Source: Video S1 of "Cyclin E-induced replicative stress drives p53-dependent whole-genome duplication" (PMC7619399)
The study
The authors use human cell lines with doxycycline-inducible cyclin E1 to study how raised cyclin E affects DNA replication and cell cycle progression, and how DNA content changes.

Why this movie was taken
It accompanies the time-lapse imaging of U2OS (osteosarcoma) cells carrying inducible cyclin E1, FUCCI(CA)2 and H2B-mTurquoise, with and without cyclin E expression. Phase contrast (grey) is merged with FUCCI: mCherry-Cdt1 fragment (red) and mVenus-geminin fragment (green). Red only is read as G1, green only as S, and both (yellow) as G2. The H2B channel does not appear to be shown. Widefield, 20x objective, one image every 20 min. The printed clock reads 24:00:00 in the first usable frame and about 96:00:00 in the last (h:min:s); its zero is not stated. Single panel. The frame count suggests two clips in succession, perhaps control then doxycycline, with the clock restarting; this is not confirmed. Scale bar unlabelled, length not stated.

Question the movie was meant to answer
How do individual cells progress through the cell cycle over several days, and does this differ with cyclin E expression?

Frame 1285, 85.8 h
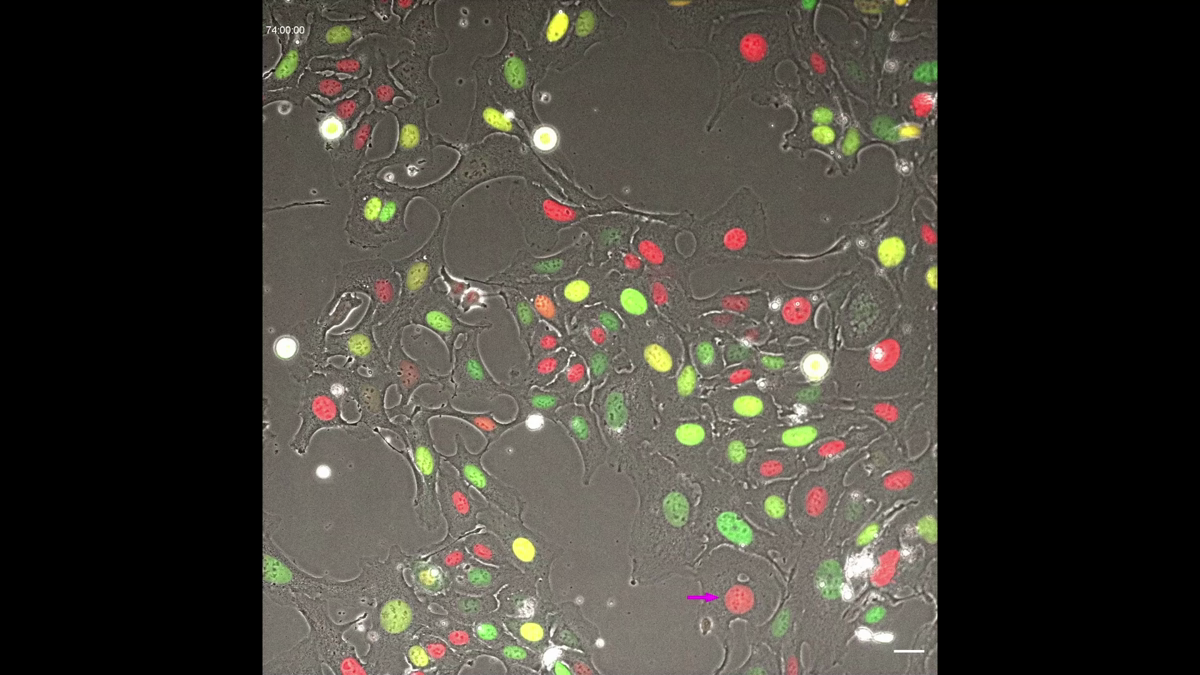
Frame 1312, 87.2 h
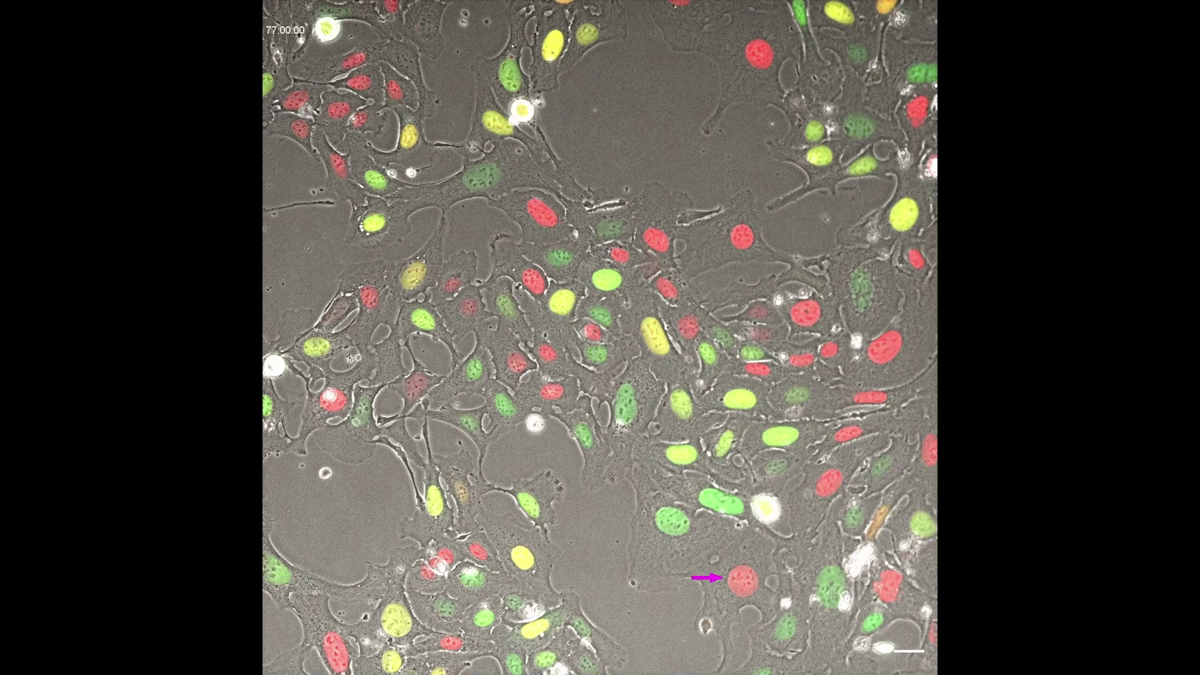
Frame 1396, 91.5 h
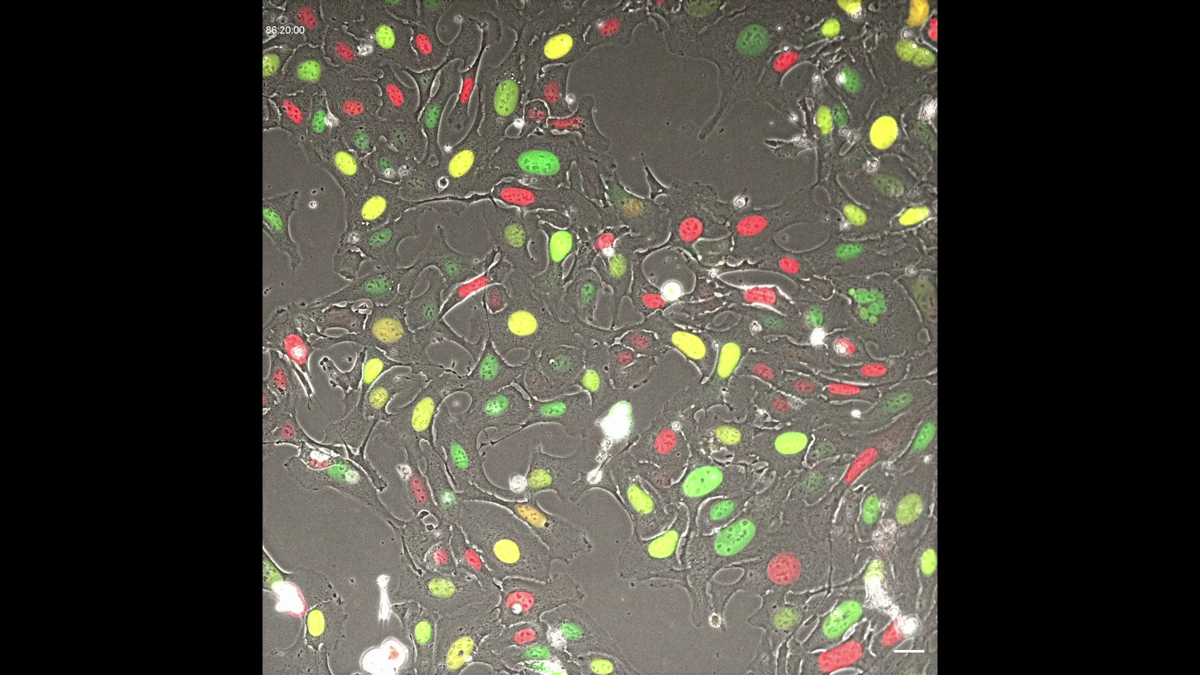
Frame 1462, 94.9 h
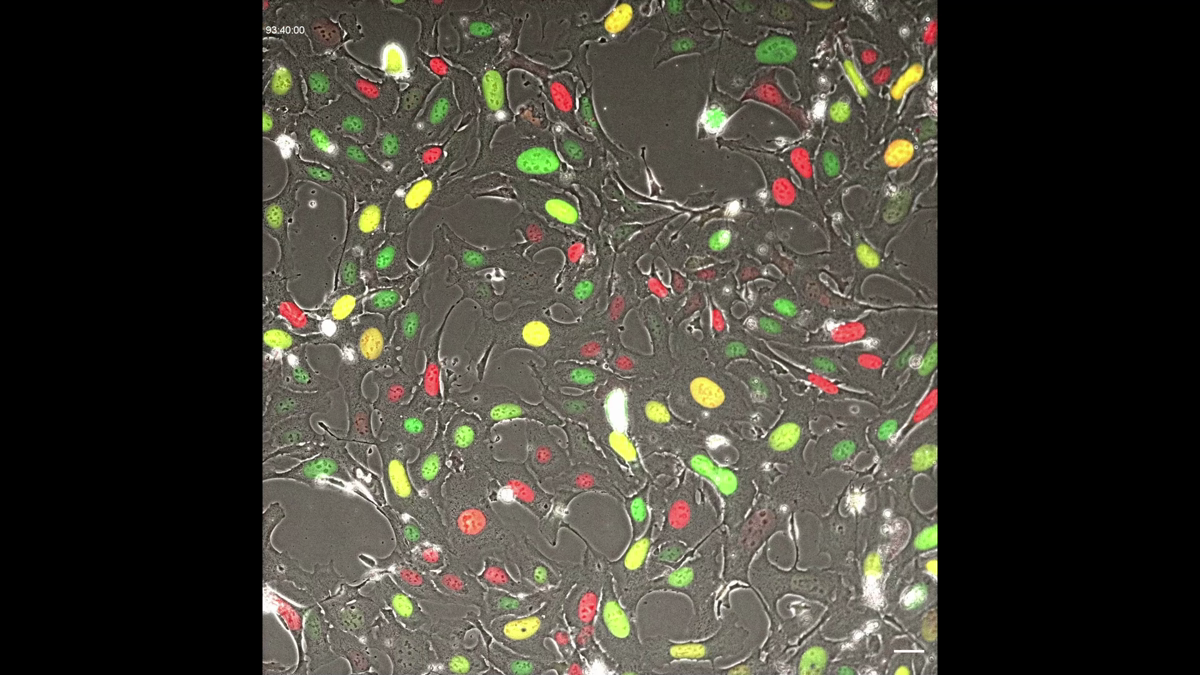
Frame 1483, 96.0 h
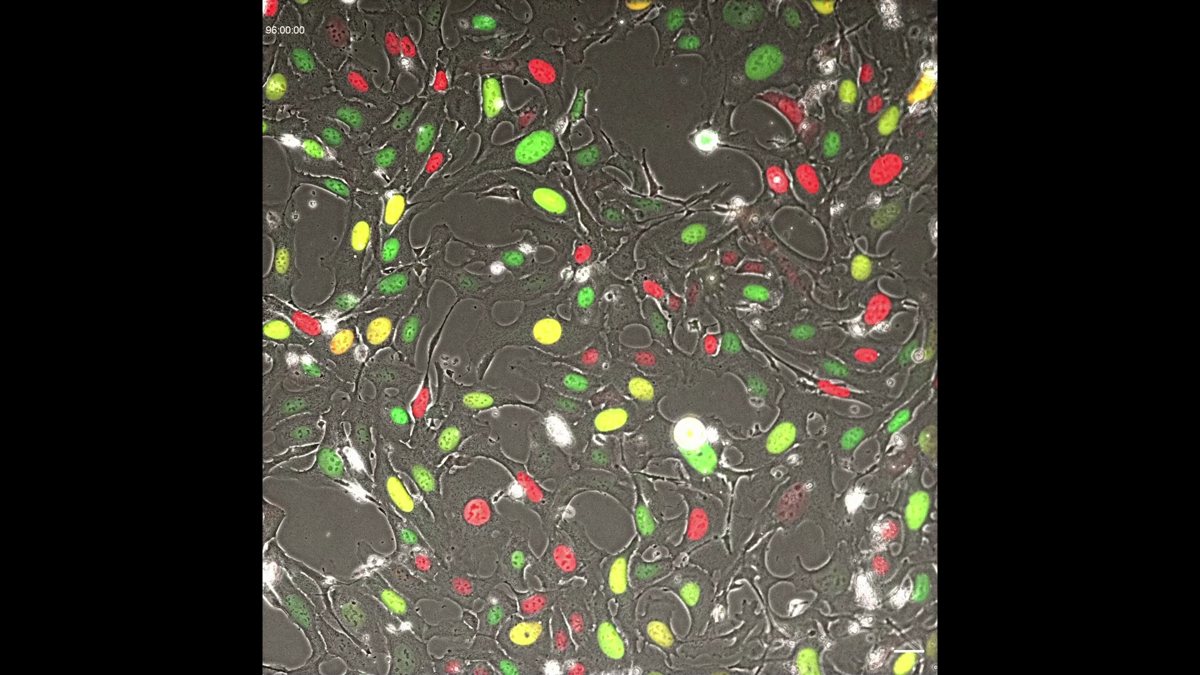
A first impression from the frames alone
The exit after the extra S phase seems to skip the double-positive state. In their first flat exits, cells pass from double-positive through a Cdt1-weighted mix to Cdt1-only. The second exit looks different. The giant nucleus is geminin-only at 86:20 and 87:00, dim geminin-only at about 91:40, and faintly Cdt1-positive by 93:40, with no clear double-positive stage in the frames available. The lobed nucleus also fades from geminin to faint Cdt1. The Cdt1 fragment is known to reaccumulate once CRL4-Cdt2 is no longer active at replicating DNA. Losing geminin without prior Cdt1 recovery could therefore mean that APC/C-Cdh1 reactivated straight from S phase, or that replication ended with almost no G2. If so, the second cycle is not a repeat of the first, and DNA content may not rise in whole doublings. Reporter dilution in a huge nucleus could also hide Cdt1. The two giant neighbours lie close together, so identity carries some risk.

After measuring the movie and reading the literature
A giant cell leaves S without visible G2
In one cancer cell forced to copy its DNA again without dividing, the marker of S/G2 began to disappear before the marker that normally shows copying is over came back, so this second round may have been cut short, though DNA copying itself was not measured.

Limits first: no PCNA, EdU or H2B is visible, so whether DNA was still being copied is untested, and no other movie gave a valid test. The positive case is one cell.

When cyclin E is forced on, some U2OS cells skip mitosis: they wait in a double-positive G2, lose geminin while Cdt1 stays high, and enter a G1-like state from which they can replicate again. The first reader proposed that the exit after this extra S phase skips the double-positive state. At full 20-min sampling the observation holds for the named cell B, the only completed second exit after a flat first exit that I could follow (1 of 1).

At B's first exit (61-63 h) Cdt1 is steady at 125-129 units as geminin collapses. B re-enters S at about 71 h and is geminin-only for 19 h. From 90.0 h geminin falls, half gone by about 91.7 h and absent at 93.0 h. Cdt1 reads 6-10 until about 92.3 h, then climbs slowly to 23 at 96 h. Falling bleed-through could hide a small rise from about 91 h, so the gap may be nearer 1 h, but geminin still starts first.

The lobed cell L is weaker. Its earlier exit was a failed mitosis, and after bleed correction its Cdt1 may rise slightly during the fall. One of its micronuclei gained Cdt1 while the lobes were still green.

The broader claim, that the second cycle is not a repeat of the first, is not supported as a rule. Arrowed cell 48 re-entered and became double-positive again from about 90 h; neighbour A partly regained Cdt1. First exits also vary: two dim cells drift through olive to red.

The leading reading is that geminin destruction began before CRL4-Cdt2 shut off, leaving little or no G2. A G2 of up to 2-3 h, or weak reporter synthesis, remains possible because Cdt1 returns dimly even after exit. Dilution alone does not explain it: area grew about 1.3-fold, whereas Cdt1 differs more than tenfold. Control cells show only faint Cdt1 before normal mitosis, so faint Cdt1 is not proof of S phase.

The parts of the paper I read describe bypass as G2 to EC-G1, list no S to EC-G1 class, and report EC-G1 DNA 2.4-2.7% below G2. Main figures and S3-S7 were not viewed. A PARP-inhibitor study also defines endocycling as exit from G2. Endocycles with little G2 are a known idea (established knowledge), so this is a new case of a known kind.

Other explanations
1. Short G2 (under about 2-3 h) with slow reporter resynthesis, about 30%. For: Cdt1 comes back dim and slowly even after exit. Against: the authors' sorted re-replicated cells have a long mean G2 (about 18-20 h), although with wide spread and after dox withdrawal.

2. Reduced Cdt1-reporter synthesis or a failing cell, about 20%. For: in both B and L Cdt1 after the second exit is far below first-cycle level (B 23 versus 125). Against: nuclear area grew only about 1.3-fold, so dilution alone cannot take 125 down to 8; geminin was bright until 90 h; B is flat with an intact nucleus at 96 h. Reduced synthesis is not excluded.

3. Display clipping, bleed-through or illumination as the whole cause, about 4%: neighbours in the same frames are bright red and yellow, and background is stable, but bleed-through affects the timing as stated.

4. Mis-tracking or neighbour swap, about 1%: B has one track and A stays green beside it.

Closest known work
Nearest opened: PMC7619399 (source). Same: cells, reporters, geminin loss without mitosis, incomplete DNA before bypass. Left as new: the reversed reporter order at a second exit, in one cell.

PMC12871375 (opened, keyword passages only): PARP-inhibitor-treated breast cancer cells with PCNA and CDK sensors; p21-driven G2 exit, re-entry to a second S phase, slippage as another route, and a micronucleus entering S asynchronously. Differs: endocycling is defined as exit from G2; I saw no S-phase exit in those passages.

Not opened (search abstracts only): PMC7188793, Chk1 promotes Cdh1 degradation in S phase; PMC3474755, Emi1 loss activates APC/C-Cdh1 and causes rereplication in zebrafish; PMC5177773, FUCCI and H2B imaging of polyploid giant cancer cells.

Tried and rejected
- Event screen 1: 26 of 90 geminin-loss events had Cdt1 at least 0.9 of peak geminin, a few of these with bright phase and so not clearly flat. Two first-cycle flat exits were dim and intermediate (tracks 196 and 205, ratios 0.56 and 0.63); inspected, they pass slowly through olive to red. First exits therefore vary too, which weakens the first-versus-second contrast.
- Low-Cdt1 screen: only B in the dox clip. It missed L, whose track ended first.
- Re-coded screen with local background: 0 in the dox clip, missing B itself, so it is not a valid negative.
- Control clip (49 of 56 hits low) and S6 (36 of 73): the criterion does not discriminate there.
- Track 326 (pre-fall ratio 0.06, frame 1291): not inspected.
- Track chain 314/538, used in my first draft as a second-cycle cell, is withdrawn: its earlier geminin loss had bright phase (194) and a small nucleus, so it is probably a mitotic daughter. Chain 206 is excluded for the same reason (area 600 to 320, bright phase 210).
- Chains 84, 116/397 and 372/525: inconsistent areas or cut by the image edge; not used.

